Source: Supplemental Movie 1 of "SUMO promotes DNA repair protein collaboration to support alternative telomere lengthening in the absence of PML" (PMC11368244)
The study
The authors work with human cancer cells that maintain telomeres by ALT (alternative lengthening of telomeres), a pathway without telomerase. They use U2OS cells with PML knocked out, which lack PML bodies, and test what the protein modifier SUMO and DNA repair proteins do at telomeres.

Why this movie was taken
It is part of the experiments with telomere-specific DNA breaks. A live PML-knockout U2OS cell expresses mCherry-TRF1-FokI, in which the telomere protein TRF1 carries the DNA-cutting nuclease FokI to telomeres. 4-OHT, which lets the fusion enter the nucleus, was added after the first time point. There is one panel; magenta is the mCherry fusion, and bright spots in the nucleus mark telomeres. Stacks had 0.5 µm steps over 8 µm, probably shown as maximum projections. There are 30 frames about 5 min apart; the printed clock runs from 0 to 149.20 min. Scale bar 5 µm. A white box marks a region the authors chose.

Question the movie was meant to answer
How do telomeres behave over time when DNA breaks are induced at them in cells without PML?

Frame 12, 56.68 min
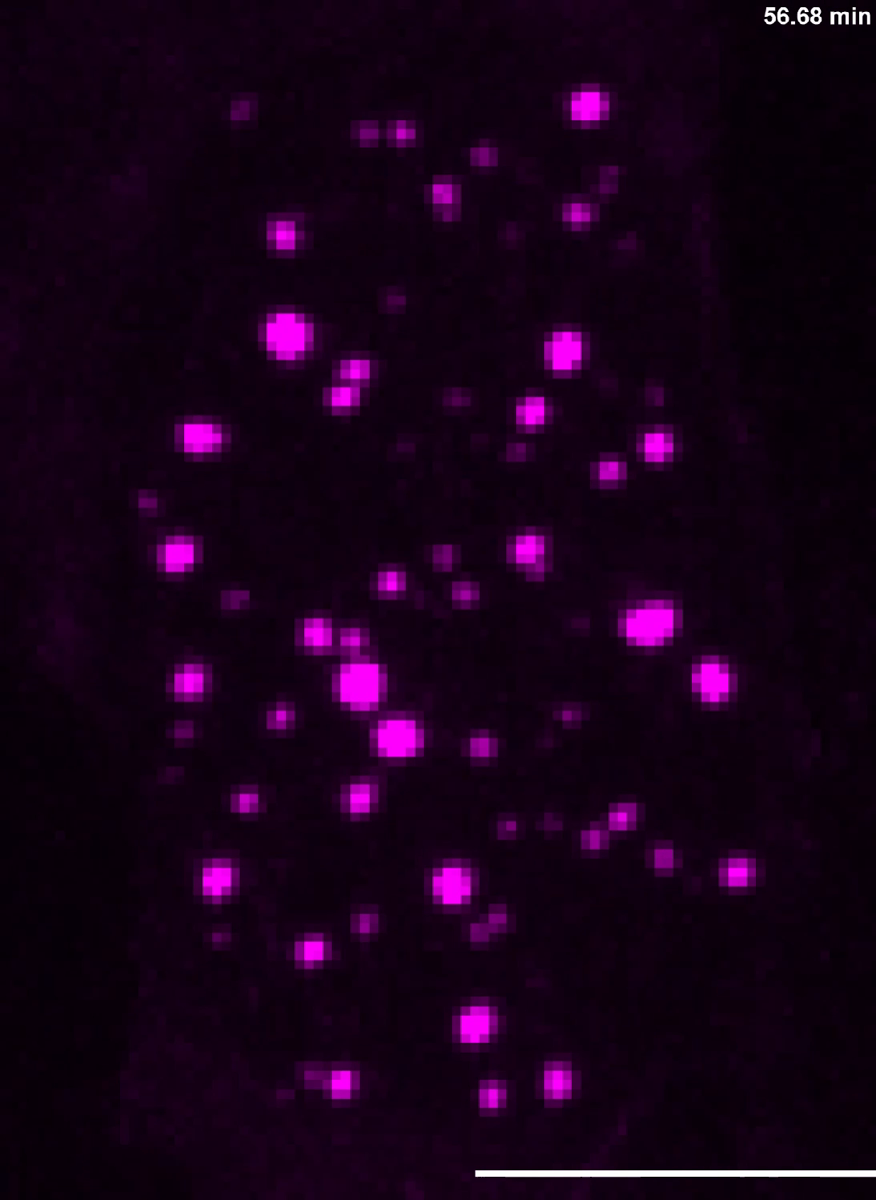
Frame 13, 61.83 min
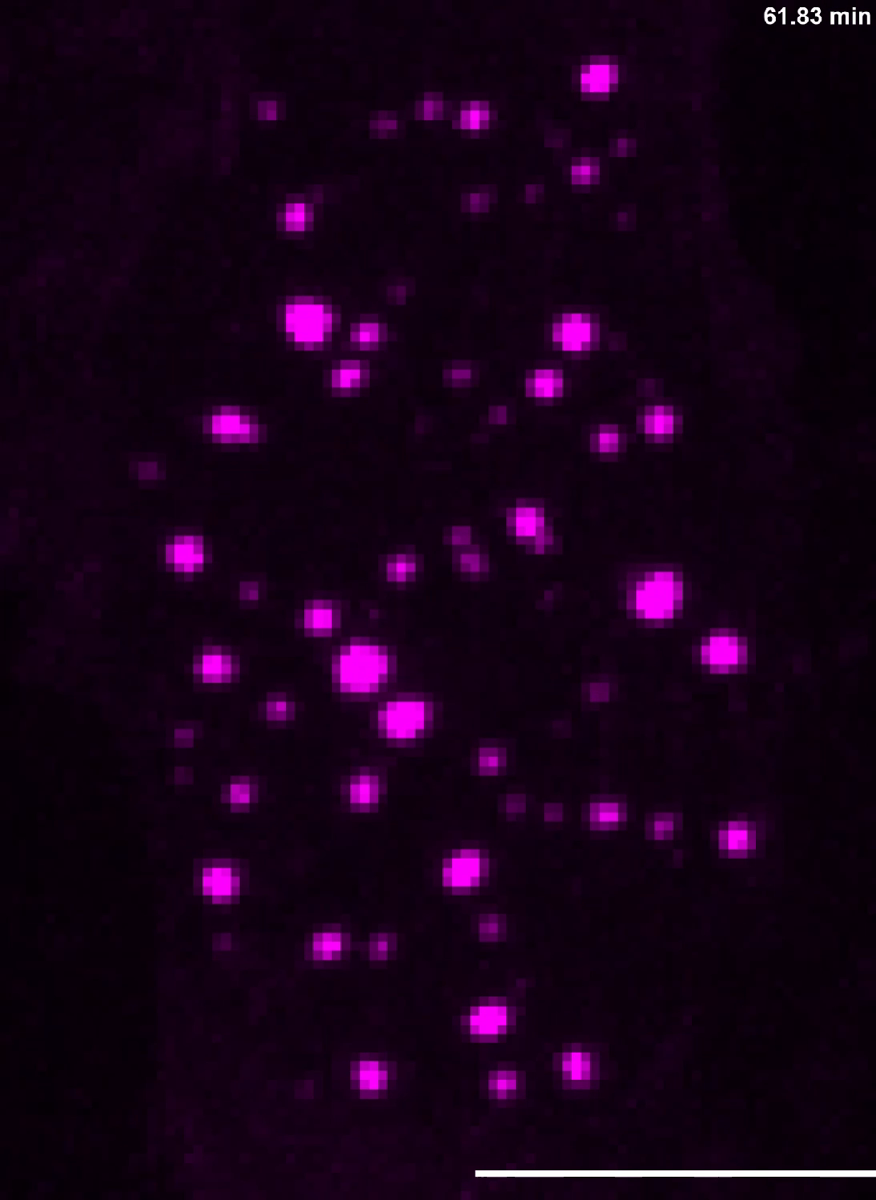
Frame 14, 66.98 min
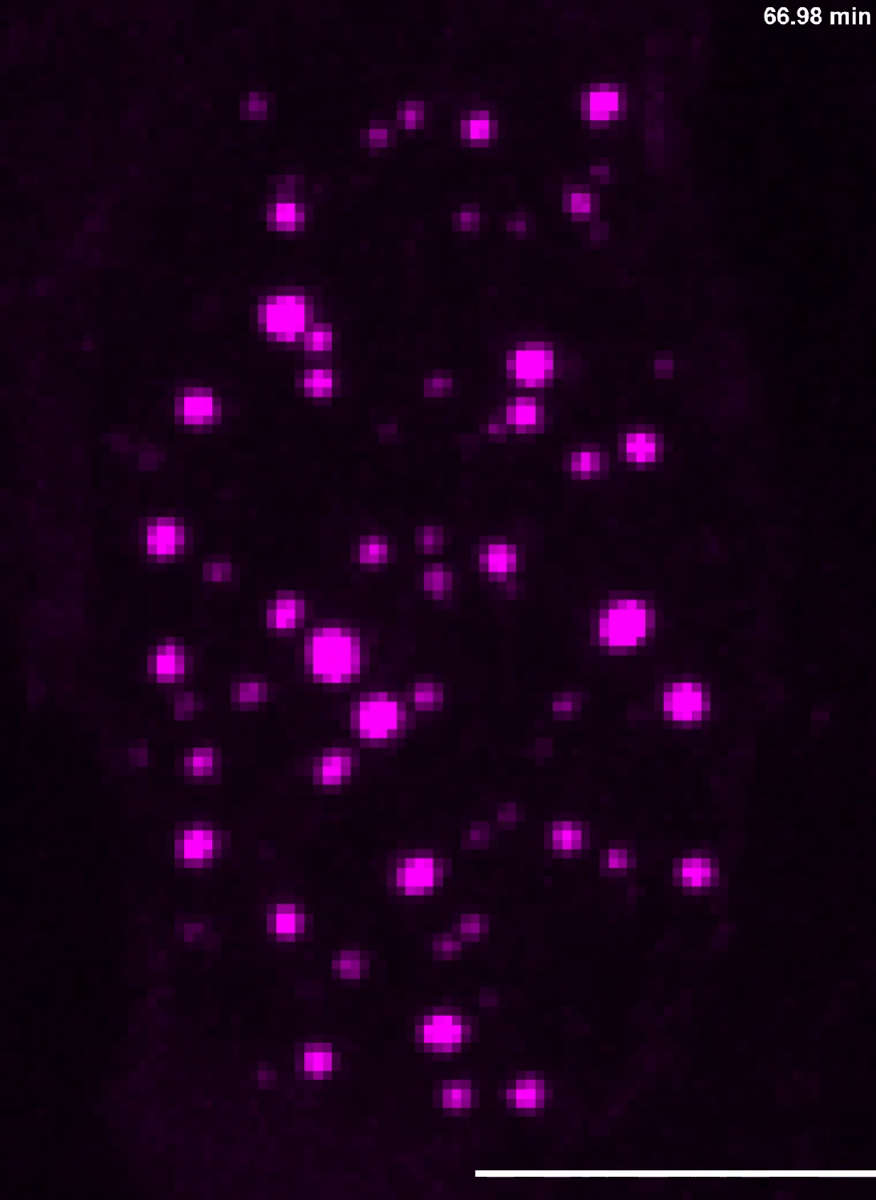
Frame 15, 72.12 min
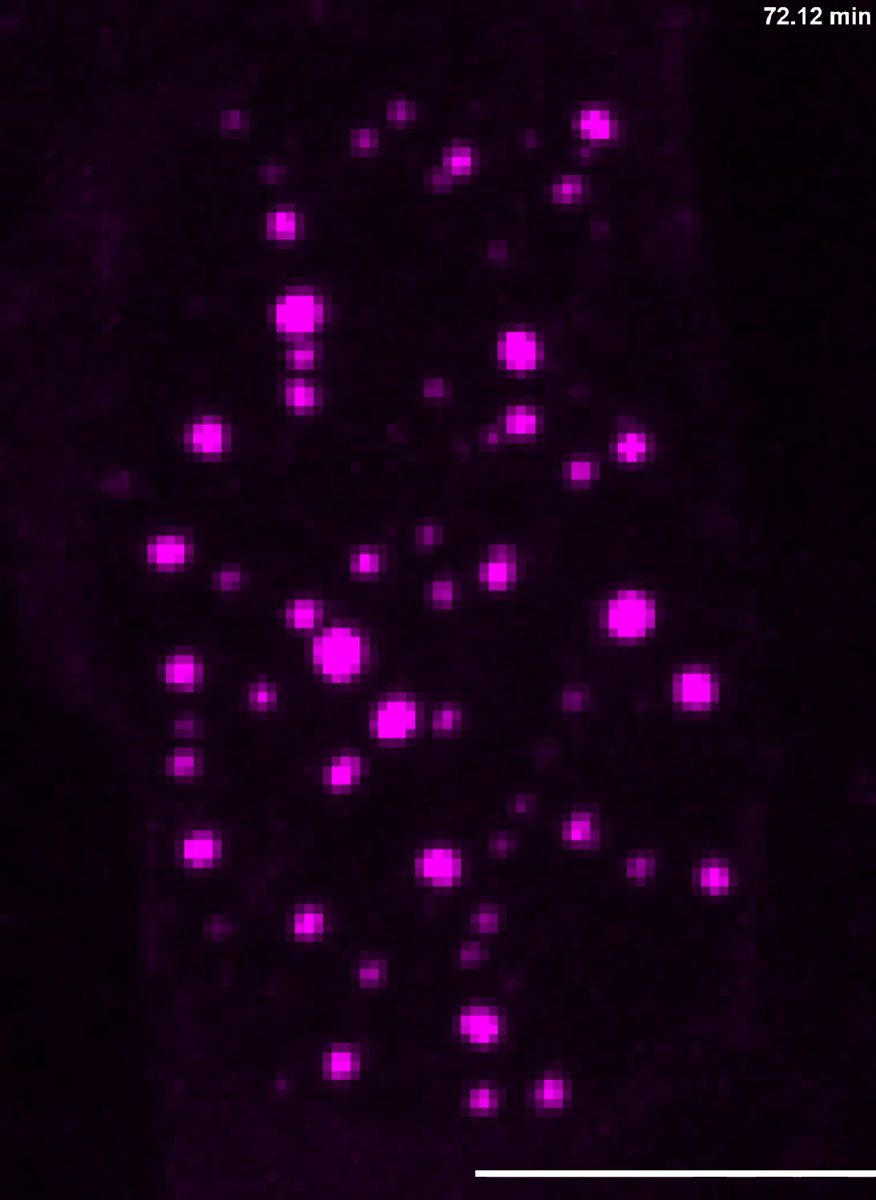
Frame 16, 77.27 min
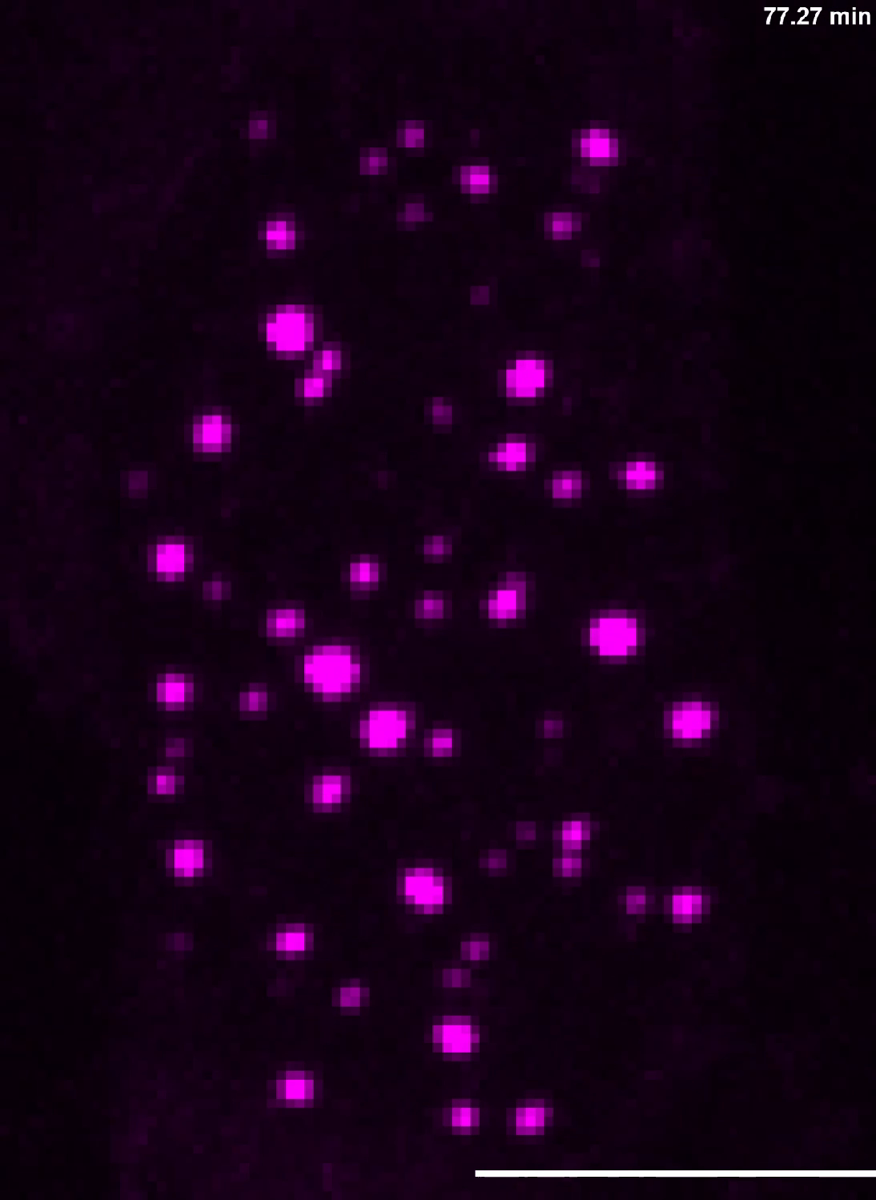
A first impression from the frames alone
One dim telomere leaves its close neighbour, crosses about 1.5–2 µm mostly in one direction, and joins a different telomere in a lasting contact. The notes record the dim upper-right join at about 118 min but not where one partner came from. Followed frame to frame, that partner looks like the dim mid-nuclear telomere that lay about 0.3 µm from another dim one at 46–52 min and about 0.55 µm from it at 57 min. From frame 16 to frame 24 its distance from the bright upper-right focus falls almost steadily (roughly 2.4, 2.3, 2.3, 2.1, 1.9, 1.6, 1.3, 0.9, 0.8 µm). Its distance from the bright mid-nuclear focus roughly doubles (about 1.1 to 2.2 µm). The two reference foci stay about 2.8–3.0 µm apart, so rotation or local compression does not explain the path. The partner also shifts upward by about 0.5 µm, and the gap between the two closes from about 0.9 to 0.3 µm before they become one focus, which stays single. In the uncut comparison cell, telomeres moved about 0.36 µm relative to neighbours in an hour, so this path is an outlier. Directed, RAD51- and Hop2-Mnd1-dependent movement of broken telomeres is known in ALT cells; a homology search of that kind without PML is inference. The distances are my estimates from contact sheets, and the telomere is dim.

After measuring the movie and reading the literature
One faint telomere travels and apparently joins another
In one living ALT cancer cell that lacks PML bodies and carries a telomere-cutting enzyme, one faint telomere left its neighbour, moved about 1.5 µm in an hour in nearly one direction, and apparently merged with another telomere for the rest of the movie; what drove it is untested.

ALT cancer cells bring chromosome ends together so that one can copy another. The source paper shows by counts that telomeres still cluster without PML when cut, while a nuclease-dead enzyme has no such effect (Fig. S1E). Fig. 1D shows one boxed pair closing a short gap. How partners approach from further away is not analysed.

What is missing comes first. There is one FokI movie, no nuclease-dead movie, and no test of RAD51, Hop2 or actin. Fig. S7 shows live dead-FokI cells only at 0 and 120 min. This is therefore one event in one cell, with its cause untested.

The event itself is real as an image. A dim telomere lay 0.4-0.5 µm from a neighbour, left it, and approached the upper-right bright focus from 2.47 to 0.85 µm between frames 16 and 24. Its steps were 0.06-0.26 µm, with no competing focus nearer than 0.40 µm, and a second tracking run found it with no ambiguous link. It moved 1.53 µm along a 1.83 µm path, while seven nearby foci moved 0.11-0.32 µm over frames 16-23. It then formed one focus with its partner to the end, with flux fitting the sum of two after dimming is allowed for. A projection cannot prove contact in depth. The scale bar may understate distances by 1.4 times.

Several measurements go against a larger reading. Two of 47 tracks in this cell make long persistent runs. A free walk with pooled steps would give about 0.5 such tracks in 55, and this one was chosen for its ending. Runs by the same criterion number 5 of 74, 2 of 75 and 0 of 44 in Movies 2, 6 and 5; no contrast is significant, and those seven runs are less straight and partly ambiguous. One of them leads into a boxed fusion in the Rad52 movie, a lead only.

The suggested RAD51 homology search is weakened by the paper: Rad51 was not enriched at telomeres after TRF1-FokI in PML-knockout cells, although RPA, Rad52 and BLM were. Undetected Rad51 could still act.

Directional telomere movement in U2OS cells is known (PMC5876328, opened), and Cho et al. 2014, not opened, describes it for ALT telomere joining. What remains new is one persistent approach ending in an apparent join in a PML-knockout cell. The test is 3D imaging every 30-60 s in PML-knockout cells with active or dead FokI, with and without RAD51 or Hop2, scoring persistence before every join.

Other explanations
1. Chance tail among about 55 tracks, chosen because it ended in a join. For: about 0.5 such tracks expected from a free walk with pooled steps; a second run in this cell. Against: typical foci are confined (exponent 0.52), and straightness 0.81 is the highest of the nine selected runs. About 35%; compatible with the observation, not with a directed mechanism.
2. Overlap in a maximum projection rather than contact. Against: one focus for seven frames, flux near the sum. About 15%.
3. Identity swap. Against: a check margins and 0 of 12 ambiguous links. About 7%.
4. Shared flow, rotation or compression. For: the references separated by 0.4-0.5 µm around f14-17. Against: nearby foci moved 0.11-0.32 µm after registration. About 5%.
5. Small extrachromosomal telomeric DNA. For: dim, little confinement. Against: successive steps are aligned more than free diffusion predicts. About 20%, overlaps with 1.
6. Condensate coalescence at close range: plausible for the last 0.4 µm only.

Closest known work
PMC5876328 (opened in part), nearest paper opened: oxidative damage triggers directional telomere movement in U2OS. Its introduction cites Jegou 2009 for long-range directional movement to clusters and PML bodies in ALT cells and Molenaar 2003 for up to 15% highly mobile U2OS telomeres, some directional. Same: a directed minority. Differs: other damage, sub-minute tracking, no PML knockout, no joining followed. Left as new: one such run ending in an apparent join in a PML-knockout cell.

Cho et al. 2014 Cell, "Interchromosomal homology searches drive directional ALT telomere movement and synapsis": nearest of all, NOT opened. Known from its title, the source's citation and PMC7073516 (opened in part, a check: RAD51 and HOP2-MND1 route). Differs, as the source presents it: PML-proficient cells.

PMC11368244, source (opened): clustering without PML, no tracking, Rad51 not enriched.
PMC13563089 (not opened, abstract only): RAD51/MND1 structures in living human cells.

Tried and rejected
Identity swap, local deformation, loss of one partner and pair-specific defocus were tested and disfavoured. Rejected from the first reading: that the path is unique (track 62), and RAD51 homology search as the likely cause. Corrected from my first report: Movies 2 and 6 were called repeats with no counted track checked by eye; on checking, the runs are weaker, less straight and partly ambiguous, and the contrast with Movie 5 is not significant. Movie 5 is also a weak null: fewer foci detected (31-34 in some frames) and less motion overall. Spot width did not settle the scale. Movie 6's pixel size is uncertain.

